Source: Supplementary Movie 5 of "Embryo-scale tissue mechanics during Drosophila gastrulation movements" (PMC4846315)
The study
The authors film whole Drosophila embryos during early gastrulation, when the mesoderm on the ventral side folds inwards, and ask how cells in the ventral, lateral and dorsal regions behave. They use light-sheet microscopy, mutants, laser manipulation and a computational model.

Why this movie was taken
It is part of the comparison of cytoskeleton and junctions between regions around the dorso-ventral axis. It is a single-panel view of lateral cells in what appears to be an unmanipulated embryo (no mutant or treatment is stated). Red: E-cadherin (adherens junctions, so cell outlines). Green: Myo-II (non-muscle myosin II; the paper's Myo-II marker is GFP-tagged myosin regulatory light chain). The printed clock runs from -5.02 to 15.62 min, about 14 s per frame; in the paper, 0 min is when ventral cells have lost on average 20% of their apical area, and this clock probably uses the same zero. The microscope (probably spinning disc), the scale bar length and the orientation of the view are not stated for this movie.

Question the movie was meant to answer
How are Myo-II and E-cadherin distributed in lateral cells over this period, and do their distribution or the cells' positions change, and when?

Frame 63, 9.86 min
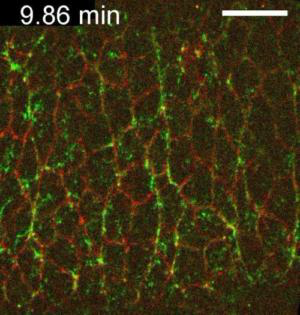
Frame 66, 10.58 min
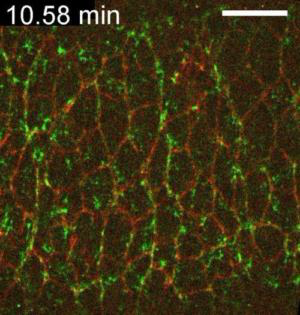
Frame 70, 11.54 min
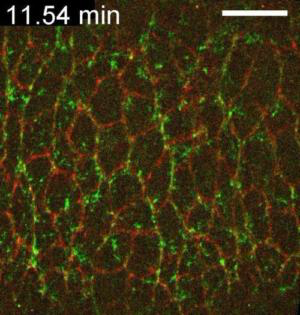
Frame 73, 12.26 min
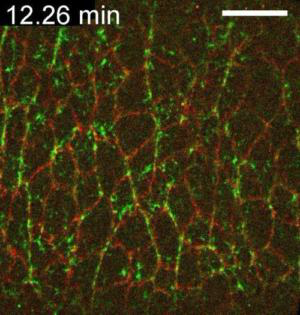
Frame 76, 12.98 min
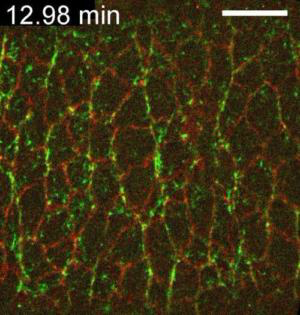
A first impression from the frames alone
A persistent speckled patch of E-cadherin travels with the tissue and is unlike any other apex in view. Seen: from about 8.4–8.9 min a roughly cell-sized patch holds dense, disordered E-cadherin specks with some Myo-II and blurred outlines. It stays identifiable to 15.62 min while advancing with neighbouring vertices, so it belongs to or lies on the embryo. Neighbouring apices are dark inside clear outlines. The notes do not mention it. The dense central Myo-II bar (12.98–13.46 min) and the crosswise spread of Myo-II at 14.18 min lie beside it. Inference: it could be a cell with internalised or medial E-cadherin, an apex lying at a different depth, a shrinking, delaminating or rounding cell, or material stuck to the surface. An abnormal cell could also change the load on its neighbours and explain the bar beside it.

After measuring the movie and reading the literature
A disordered E-cadherin patch rides the moving tissue
In one fly embryo, one small spot in the side epithelium is filled with disordered adhesion protein instead of having clear cell outlines, and it travels with its neighbours until filming ends, but this flattened movie cannot show what it is or whether it is one cell or two or three.

The deciding test cannot be run: the movie has no z-stack, membrane or DNA label, so the nature of this patch is open. What follows is one site in one embryo.

During gastrulation the lateral cells of the fly embryo slide ventrally as a sheet. Averaged in the moving frame of the tissue, most of them show a dark apex enclosed by a sharp E-cadherin outline. Right of centre, one small region is instead filled with disordered E-cadherin.

The observation holds. Chosen in frame 65 alone and carried forward with tissue flow, the site scored 82.4 for E-cadherin fill over frames 69-87, against 57.4 ± 6.1 elsewhere; 0 of 1,578 overlapping seeds reached it. The margin is narrow: an ordinary vertex scored 79.8. Segmenting averaged frames gave a second test. Regions at the patch were among the three brightest interiors of 89, 97 and 100 at frames 69, 76 and 81, but at frame 85 the patch broke into fragments too small to score. Myo-II within it was ordinary (50.0 against 46.5 ± 5.5). It moved 127 px down between frames 63 and 87; tissue to the right moved 125 px and to the left 143 px. It belongs to the epithelium or is attached to it.

Three parts of the first reading need narrowing. The patch enters from the blurred upper margin, so 8.4-8.9 min is not its onset. Its look changes from compact specks to a wider haze. And it is not a clean single cell: two or three adjacent segments are bright.

I favour an irregular site with incomplete junction belts, about 45%. Ordinary apices lying at another depth are a close rival at about 35%; the spread over several segments and the lower fine contrast at frames 75 and 83 favour it, while bright specks and normal contrast in 9 of 11 frames do not. Adherent material is possible.

The idea that the patch loads its neighbours found no support. Neither average Myo-II nor the brightest nearby interfaces differed from elsewhere. Tension itself is untested.

The source paper does not mention the patch. Figures 2 and 3 and Supplementary Figure 4 show other markers or population averages. Four other movies lack E-cadherin at this resolution. The nearest paper opened shows punctate E-cadherin in normal ectoderm and junction breakdown after Rab11 loss, later and in many cells; isolated blastoderm defects are also known. What is left as new is small: one patch, carried for about 7 min. It is a lead only.

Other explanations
1. Ordinary cells whose apices or junctions lie at another depth or tilt, with lateral membrane projected as haze (about 35%). For: later haze, several adjacent regions affected, lower fine contrast at f75 and f83, unstated imaging depth. Against: discrete bright specks, normal or raised fine contrast in 9 of 11 frames, persistence over 120 px of travel. Blur alone would dim, not brighten, red.
2. Material stuck to the embryo surface (about 12%). For: irregular texture, not following one cell outline. Against: mainly red, keeps pace with tissue, changes shape. Adherent red material is not excluded.
3. Ordinary cell with raised medial or vesicular E-cadherin (about 6%). For: E-cadherin vesicles exist in normal ectoderm. Against: outline missing; one such site in this field.
4. Noise, compression, drift, bleed-through or display scaling (about 2%). Against: held-out co-moving test, green not raised, no jump in frame-to-frame difference.
5. Mitotic rounding: no DNA label, not testable; no division seen. Within the remaining uncertainty.

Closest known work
Nearest opened: PMC2763285 (passages). Same: punctate E-cadherin in ectoderm (mostly basal, in normal embryos) and broken junction belts (after Rab11 loss). Differs: extended germband, many cells, mutant; here one site, earlier, no stated treatment. Left as new: only the persistence of one such patch through lateral displacement.
PMC13197460 (opened by passages): nuclear loss leaves blastoderm holes, mainly at 29 °C; a few isolated subcortical nuclei also at normal temperature. A possible source of isolated defects; E-cadherin texture not in passages read.
PMC9507124 (opened by passages): nuclear fallout after defective divisions. Same caveat.
PMC6258672 (opened by passages): medial Myo-II raises junctional E-cadherin. Differs: junctional, and Myo-II here is ordinary.
PMC5693868 (opened by passages): Myo-II cables and medial pool in lateral ectoderm; no such patch in passages read.
PMC6037471, PMC3817131 (not opened).

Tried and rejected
Onset at 8.4 min: unproven, enters from the blurred top edge.
Raised Myo-II around the patch: no rise in ring mean or brightest interfaces.
Thresholded area over time: 40-286 px jumps, no claim of shrinkage or delamination.
Single-cell boundary: watershed over-split the field and gave 2-3 bright neighbouring regions, so "one cell" is not kept.
Defocus alone: fine contrast not lowered in 9 of 11 frames, lowered at f75 and f83.
Per-frame brightest-window ranking: other sites equalled or beat it in several frames; replaced by the held-out test.
Other movies as controls: wrong marker or resolution.

